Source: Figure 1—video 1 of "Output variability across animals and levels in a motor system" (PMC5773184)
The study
The authors record three levels of the leech heartbeat system (pattern-generating interneurons, heart motor neurons and the hearts themselves) on both body sides, and ask how much the timing between segments varies within and between animals. The leech has two tubular hearts, one on each side, running the length of the body.

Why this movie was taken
It is an example of the video imaging used to extract the beat pattern of both hearts in vivo. It shows an intact adult medicinal leech (Hirudo sp.), flattened, covered with artificial pond water, at room temperature (21–22 °C). Ventral view, lit from below; anterior is to the left and the animal's left side is at the top. Midbody segments 6 to 15 are visible. Single panel; no fluorescent marker is described, and the frames carry no labels, clock or scale bar. The paper does not identify the pale round bodies. Many file frames are repeats (about 500 distinct of 4497); the frame interval is not stated.

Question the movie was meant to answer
How do the hearts on the two sides constrict along the body, and how does their pattern behave over time?

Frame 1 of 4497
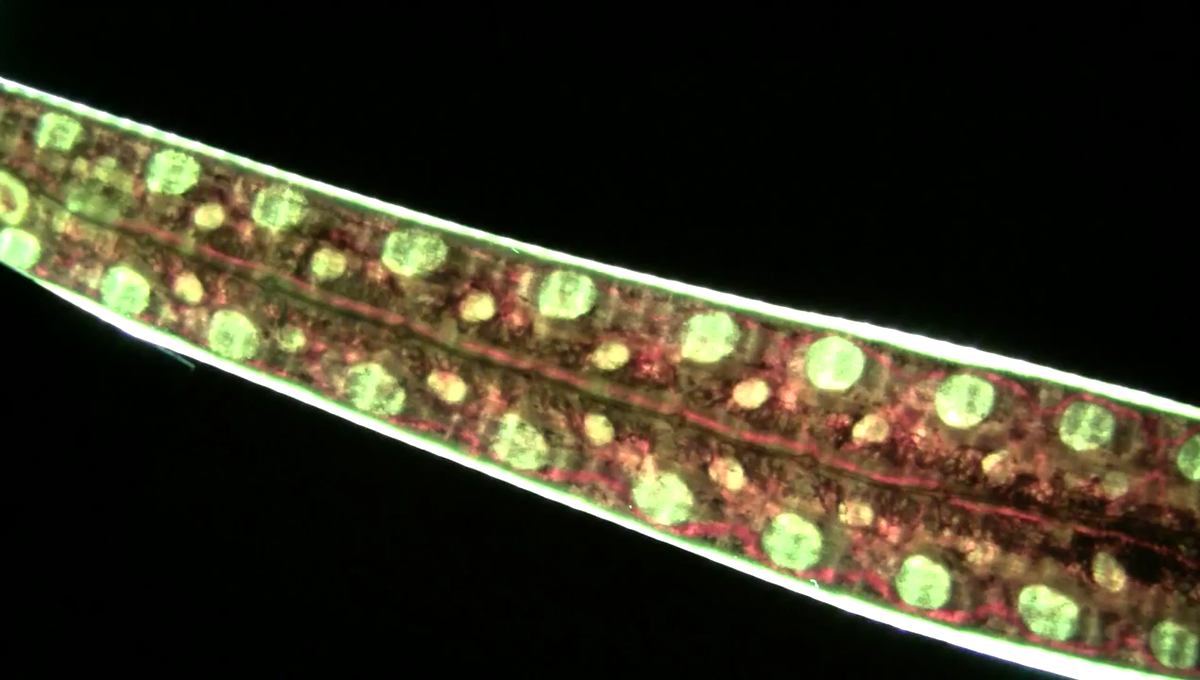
The leech moves its blood with two muscular lateral tubes, the hearts, which run the length of the body and are seen here through the transmitted-light body wall of segments 6–15. No dye is needed, because haemoglobin dissolved in the blood makes filled vessels stand out and emptied ones fade. From other work, pattern-generating interneurons in anterior ganglia rhythmically inhibit paired segmental heart motor neurons, whose bursts entrain the heart muscle. Typically one heart constricts in a rear-to-front wave while the other constricts almost synchronously along its length, and the sides swap roles every few dozen beats. The recording probes the timing of constriction between segments and sides, and how much it varies.

At this moment the hearts appear unequally filled. The right heart holds blood from mid-body backward, weaving past the large lateral bodies, whereas the left is hard to trace at mid-body and shows blood mainly in the most posterior segments. The right is therefore probably relaxed and filling there while much of the left is constricted, though one frame cannot show direction or mode. The midline blood-filled line is probably the ventral vessel, which surrounds the nerve cord. The segmentally paired pale bodies may be nephridial bladders (large, lateral) and testisacs (small, medial).

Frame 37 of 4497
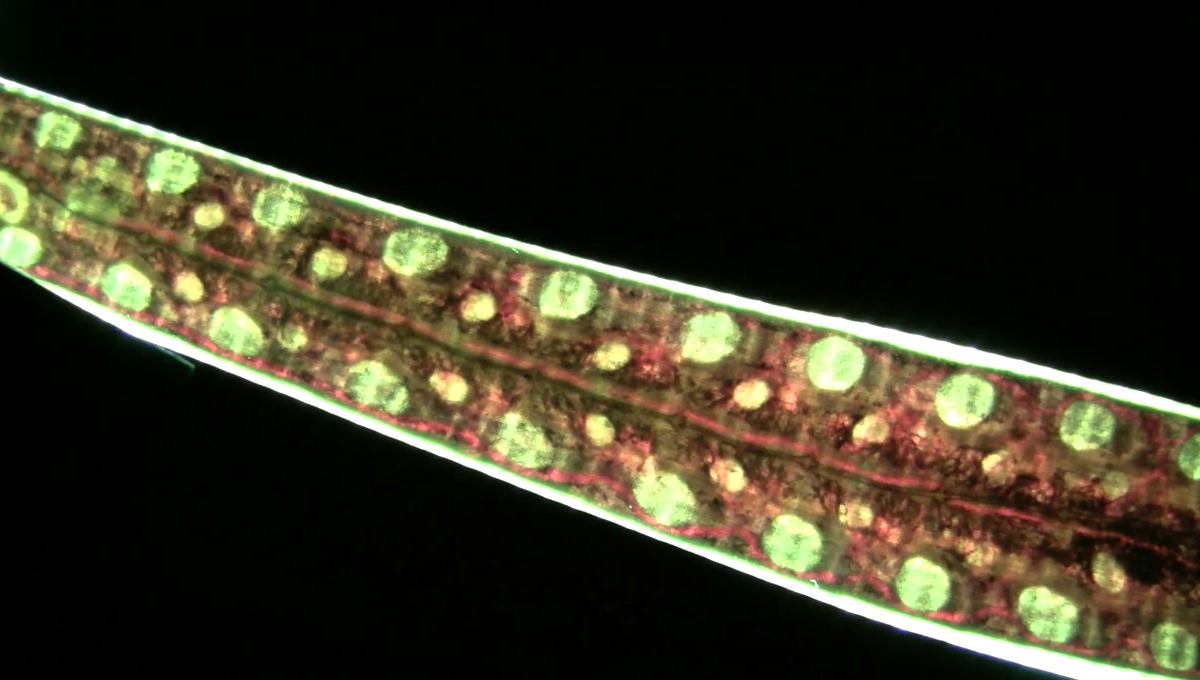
The right heart is filling its anterior segments, which looked nearly empty at the start. Blood first shows there as a faint strand along the flank, then becomes a continuous tube running forward past the anterior lateral bodies. Most of this appears in a single early step and builds more slowly afterwards. The right-side lateral bodies in this region shift slightly toward the midline, consistent with a swelling heart pushing them aside.

The anterior heart muscle has probably relaxed as its motor neurons are inhibited, admitting blood from behind. The right heart further back, already full, looks somewhat thinner by the end, so its rear segments may be starting to constrict and drive blood forward. That rear-to-front order would fit the peristaltic mode, but one filling phase cannot establish it.

The left heart stays hard to trace at the front and mid-body, so the two sides remain out of phase there. The midline vessel barely changes, as expected of a vessel that does not pump.

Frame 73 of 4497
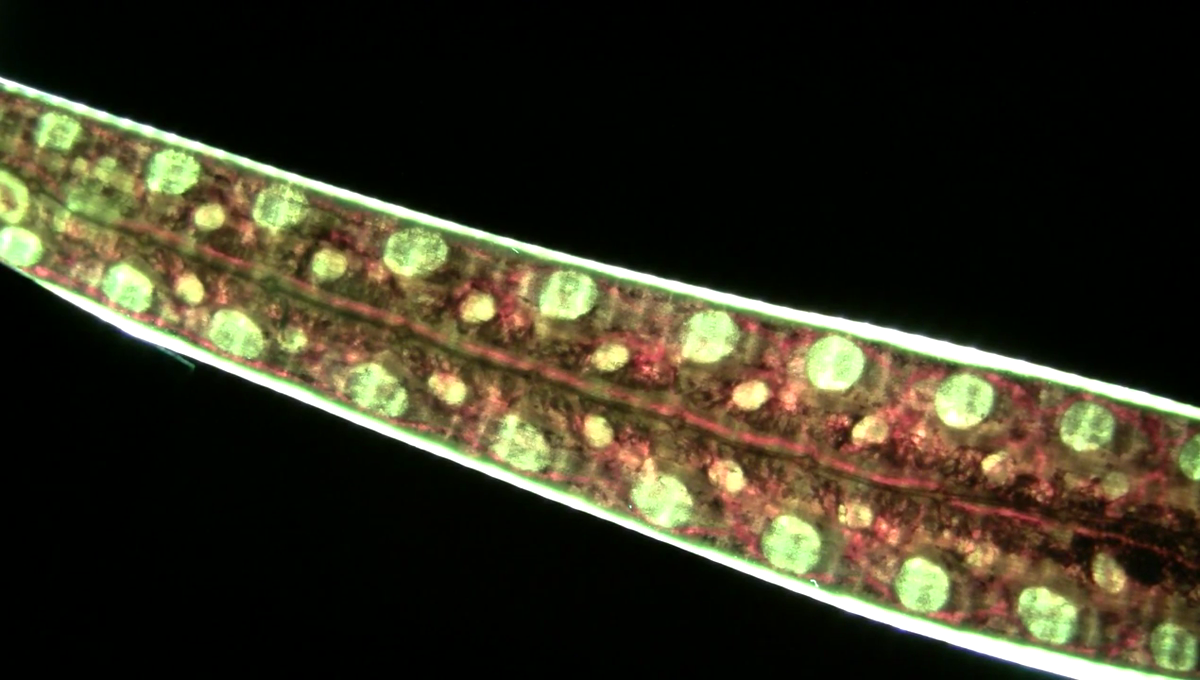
The right heart is now constricting through the mid-body, reversing the filling seen earlier. Its broad, blood-filled tube narrows and breaks into faint strands beside the lateral bodies. The emptying is ordered: the more posterior mid-body segments thin first, while the stretch just ahead still holds a clear column of blood, which then fades too. Some blood remains visible farther forward. The right-side lateral bodies in this region settle back very slightly toward the flank, as expected if a swollen tube beside them has collapsed.

This rear-to-front sequence strengthens the earlier suggestion that the right heart is in the peristaltic mode, pushing blood toward the head, though a single beat does not show how stable that mode is. Underneath, the heart motor neurons have probably escaped inhibition and begun bursting, posterior segments leading.

The left heart shows no clear mid-body refilling yet, so both hearts are poorly filled there. The midline vessel remains filled.

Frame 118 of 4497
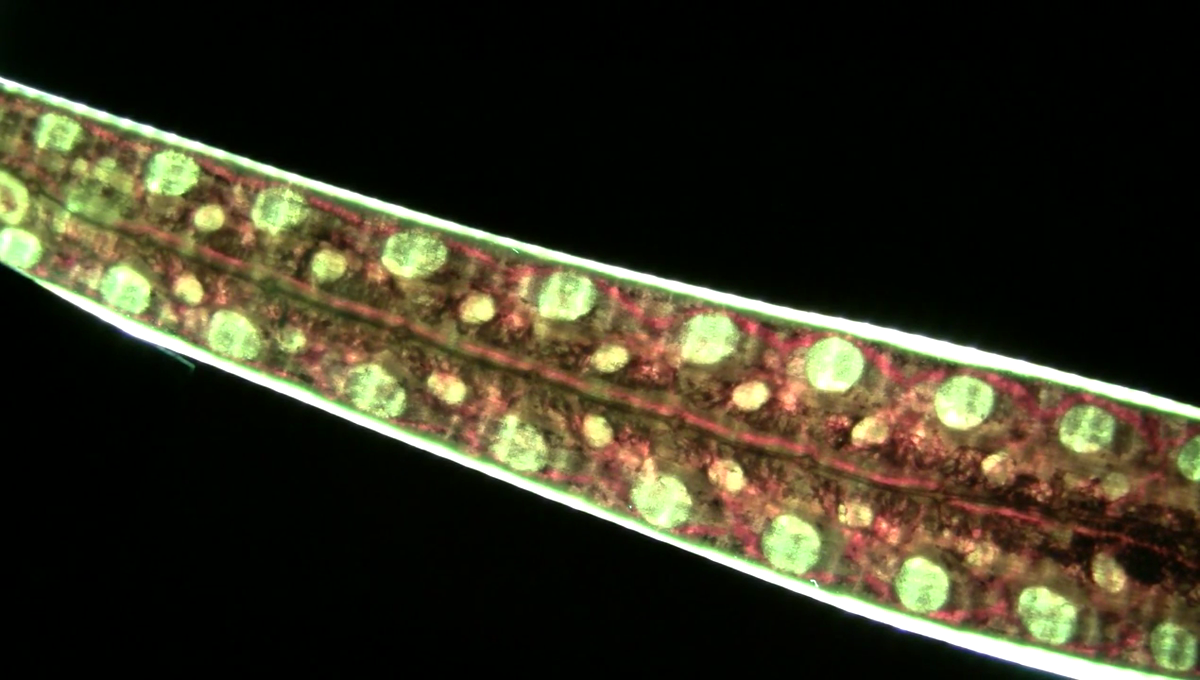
The left heart is now filling, reversing the asymmetry seen earlier. Its flank was almost bloodless at the front and mid-body, and a blood-filled tube appears there in the second half of this interval. By the end it can be followed through most visible segments, weaving past the lateral bodies. In the anterior segments it goes from a faint strand to a clear column in a few steps. The left lateral bodies shift slightly toward the midline, as the right ones did when that heart filled.

The left heart muscle has probably relaxed as its motor neurons came under inhibition, letting blood in. Segments fill close together in time, which could suit the synchronous mode, but that mode is defined by constriction, so the next left beat is the better test.

The right heart remains mostly narrow, with thin strands of blood along its flank. The two hearts are thus again out of phase, now with the left fuller.

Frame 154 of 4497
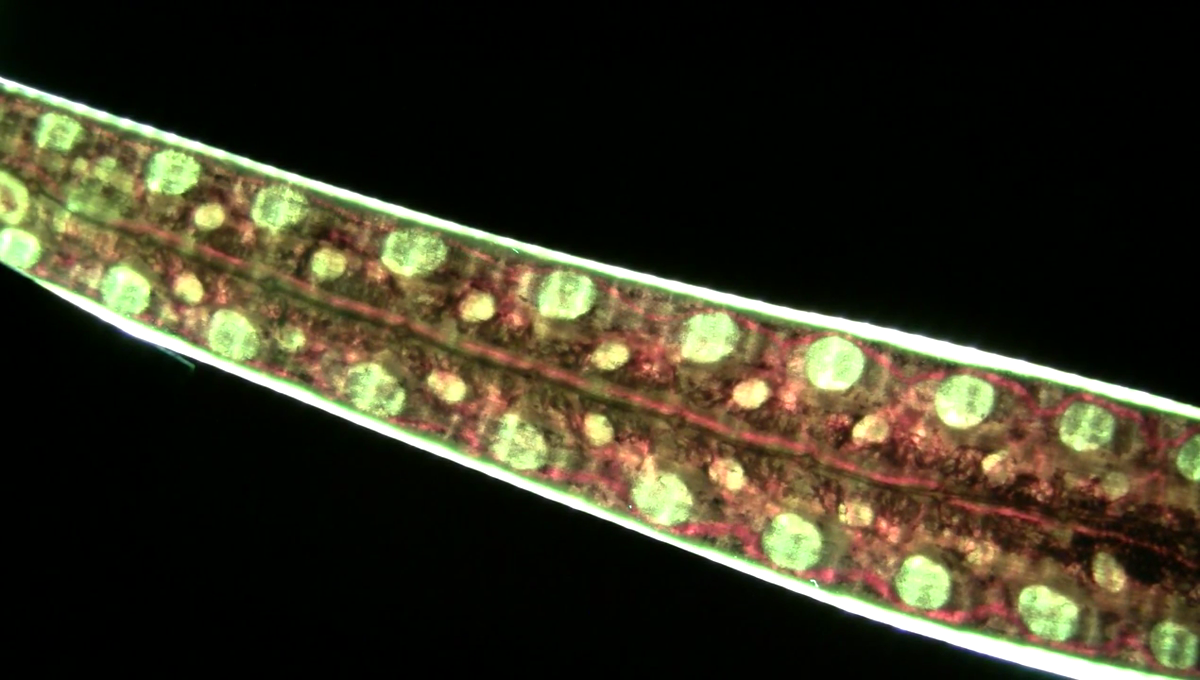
The left heart is now constricting while the right refills, so the two sides exchange roles again. The left tube, blood-filled through most visible segments at the start, thins progressively from the front through mid-body until only faint strands remain there, while the rearmost segments stay narrow but blood-filled. Front and mid-body fade at about the same time, with no sign of a wave starting at the rear. That favours the synchronous mode for the left heart, in which, from other work, front segments lead slightly, although these steps are too coarse to measure small lags.

The right heart meanwhile widens from mid-body backward into a continuous column, beginning before the left has emptied, whereas its front segments remain poorly filled. Its motor neurons are probably being inhibited there as the left ones burst. The pattern now resembles the opening state, suggesting that roughly one full beat has passed. Because the frame interval is not stated, the period cannot be given in seconds.

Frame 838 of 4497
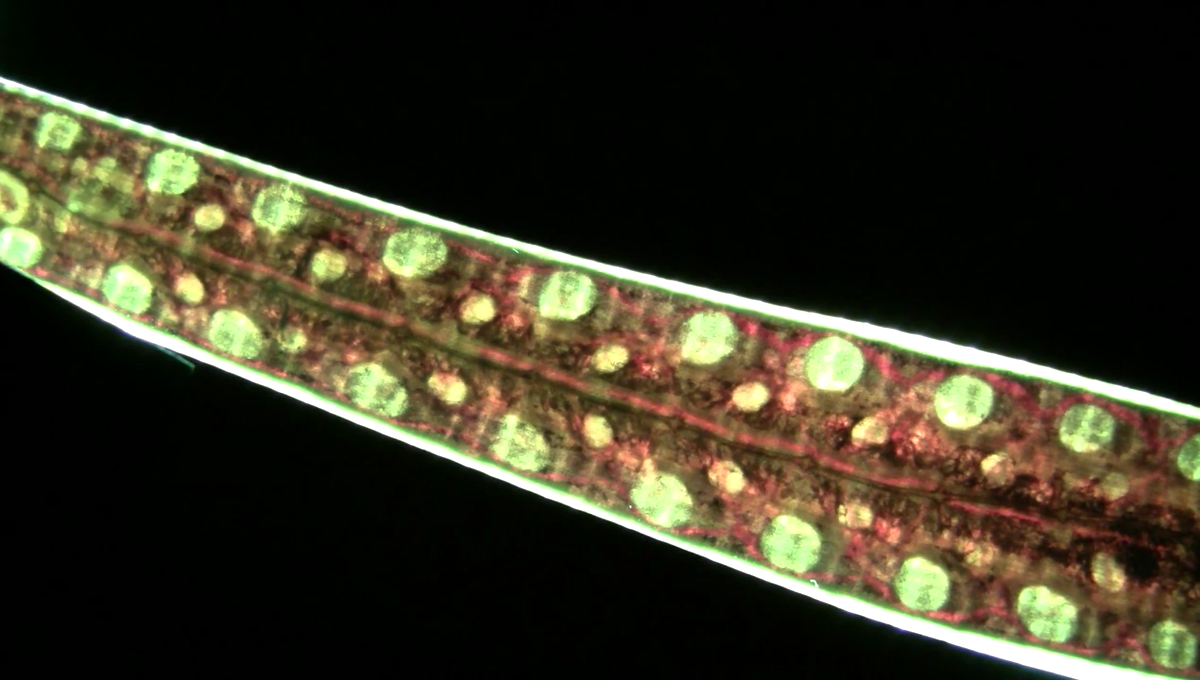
The two hearts have exchanged modes during these beats. At first the right heart kept emptying from rear to front, its visible front trailing its rear by about a third of a cycle, while the left emptied almost at once, front slightly ahead. In its beat near frame 577 the left shows almost no lag, and in its next, near frame 720, it fills and empties from rear to front, the front trailing by about a quarter of a cycle. The right heart's lag shrinks over the same few beats to under a tenth. The left front pulse also roughly doubles.

From other work, such exchanges follow when the active switch interneuron falls silent and its partner takes over, re-timing inhibition of the motor neurons on both sides (PMC3278399). The rhythm does not pause: beats still take about 150–165 file frames.

The current frame therefore mirrors the previous one: the left heart refills from the rear as the right narrows along its whole length. The midline vessel stays mostly filled, but a short pale, blood-poor stretch has appeared in it at mid-body.

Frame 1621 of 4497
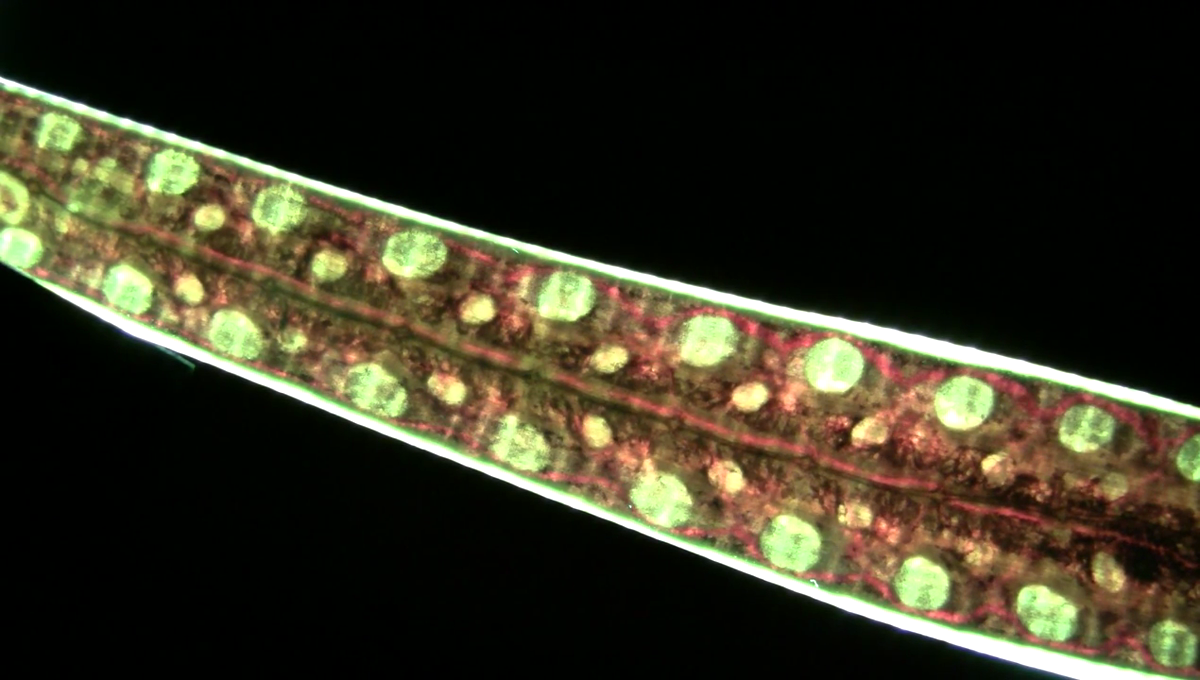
The heart rhythm has persisted through five more beats, and the exchanged roles have settled. One beat still takes about 155 file frames, and the current frame finds the animal in nearly the same phase as the previous one: the left heart fills from mid-body backward, slightly more than before, while the right is narrowing toward thin strands at the same time along its whole visible length.

The left heart is now the peristaltic side. Its rear and mid-body swell first, then blood reaches its front segments as a continuous column; mid-body thins while the segments ahead still hold blood, and these empty last, about a third of a cycle after the rear. The right heart loses its last trace of a rear-to-front lag early in this interval and then empties nearly synchronously. Its front pulses have weakened as the left's have strengthened, so the change is reciprocal, as expected if interneurons re-time both sides together.

In the midline vessel, short blood-poor stretches creep away from a mid-body point, one toward the head and one toward the tail, covering more than half a segment in these five beats. They are far slower than the heartbeat and their cause is unknown.

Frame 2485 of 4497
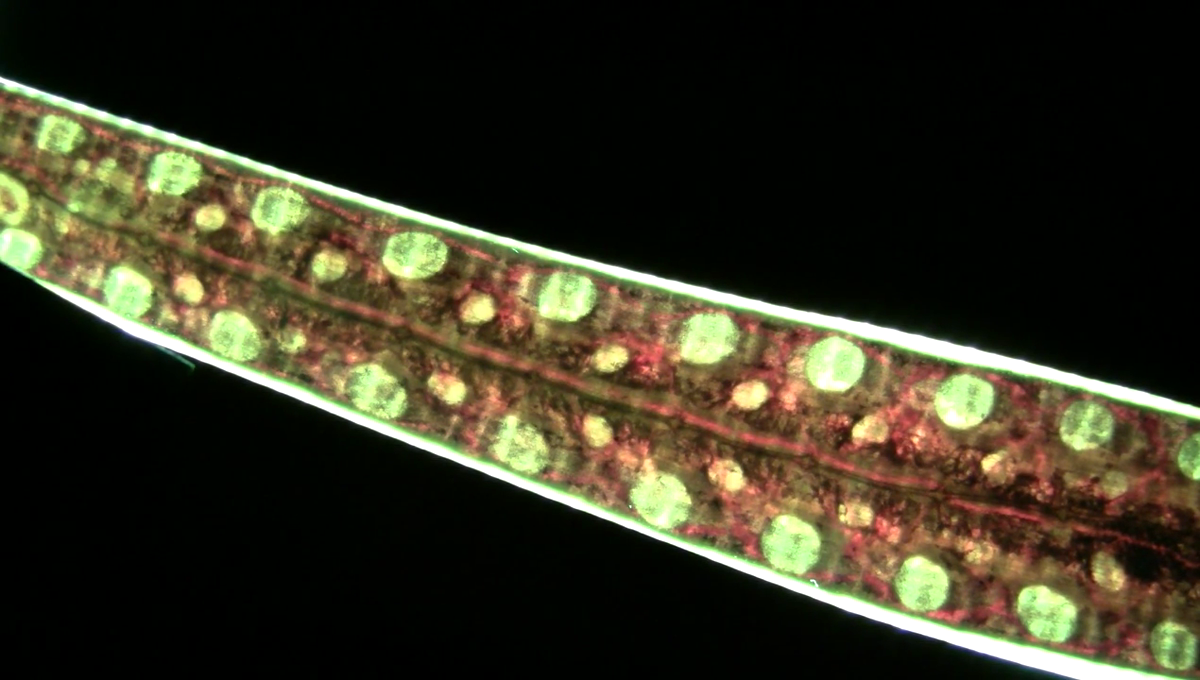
The left heart is still the peristaltic side about eleven beats after the exchange, which suggests the interneurons have kept this coordination. In the latest beat, blood fills its rear and mid-body tube first and then extends forward along the flank. Mid-body then thins while a strand persists in the segments ahead. The right mid-body heart fills while the left is narrow and empties almost at once along its length, as expected of the synchronous side. The beat takes about as long as before.

The current frame catches the interval when both hearts are poorly filled at mid-body: the left has just emptied and the right has only begun to refill. Here the left motor neurons have probably recently burst while the right muscle is only starting to relax.

Patches medial to the left lateral bodies lose blood abruptly as the left heart begins to fill, then become blood-rich again as it empties, and most are near their fullest now. They may be side vessels that drain into the relaxing heart and regain blood during its constriction, though these vessels cannot be traced.

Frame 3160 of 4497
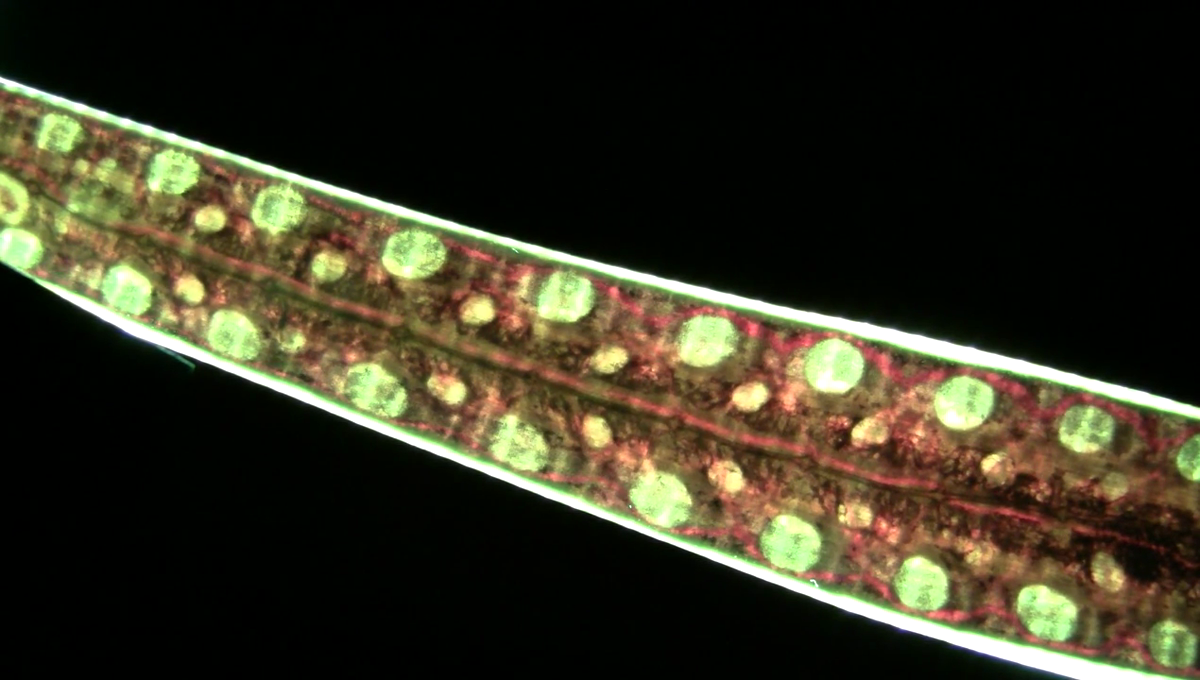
The hearts keep the coordination seen after the apparent mode change, so the interneurons have probably held the left in the peristaltic mode for several more beats, each about as long as before. In the latest beat the left heart swells in mid-body, and blood then reaches its front segments. Mid-body thins while the front still holds a column, which empties last. The right mid-body heart fills only after the left has narrowed, and no wave can be resolved along it.

The current frame catches a handover: the left refills from mid-body backward while the right, still carrying a thin column, begins to narrow. The left motor neurons are probably being inhibited as the right ones start to burst.

The patches medial to the left lateral bodies stay blood-rich while the left heart is constricted and pale as it refills. This fits side branches receiving blood during constriction, perhaps with some draining back, although the exchange itself cannot be traced.

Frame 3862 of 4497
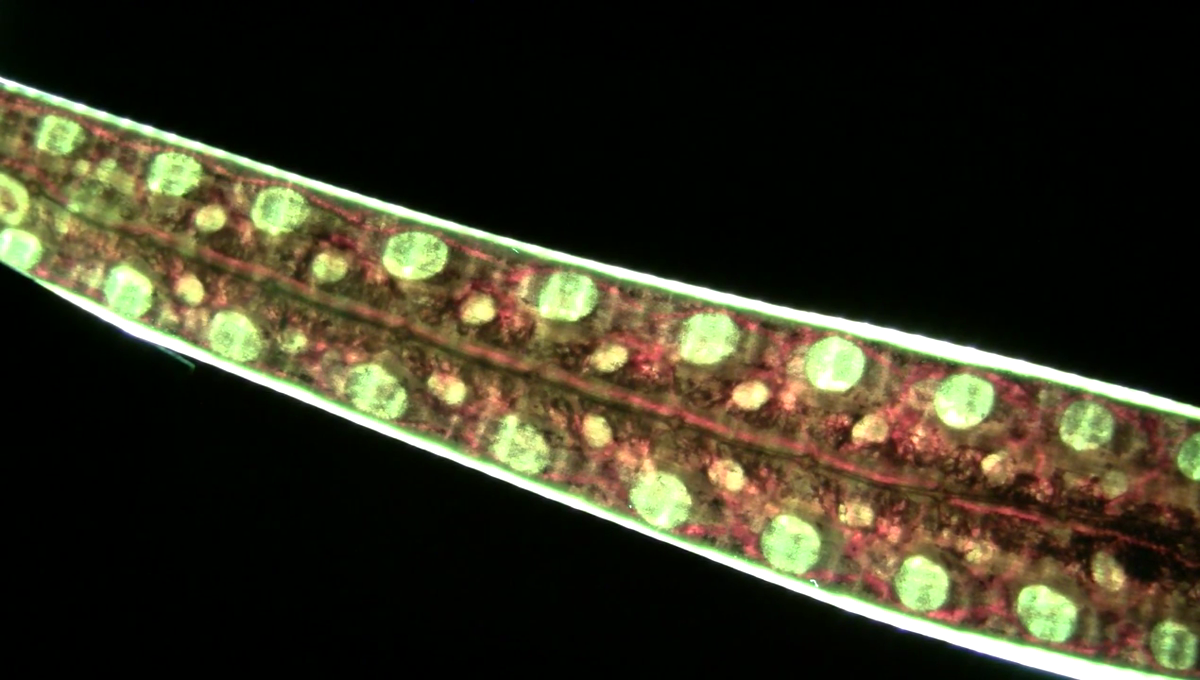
The heart system has kept the same division of roles: the left heart still empties from rear to front, and the right nearly all at once. In the latest beat the right mid-body heart fills while the left is narrow, then fades as the left mid-body swells. The left column then reaches the front segments. Mid-body thins first, and in the current frame a thin strand of blood survives only farther forward. The right has not yet refilled, so both hearts are low at mid-body, probably because the left motor neurons have just burst and the right muscle has yet to relax.

Each beat spans about as many file frames as before, and every one of the roughly twenty left beats since the exchange ran from rear to front, so the roles did not swap and return in between. An unbroken run that long fits swaps every 20 to 40 beats (PMC3278399).

The patches medial to the left lateral bodies pale as that heart fills and become blood-rich again as it constricts, supporting exchange with side branches. In the midline vessel, slow blood-poor stretches again creep both ways from the same mid-body point, about fourteen beats behind the first set.

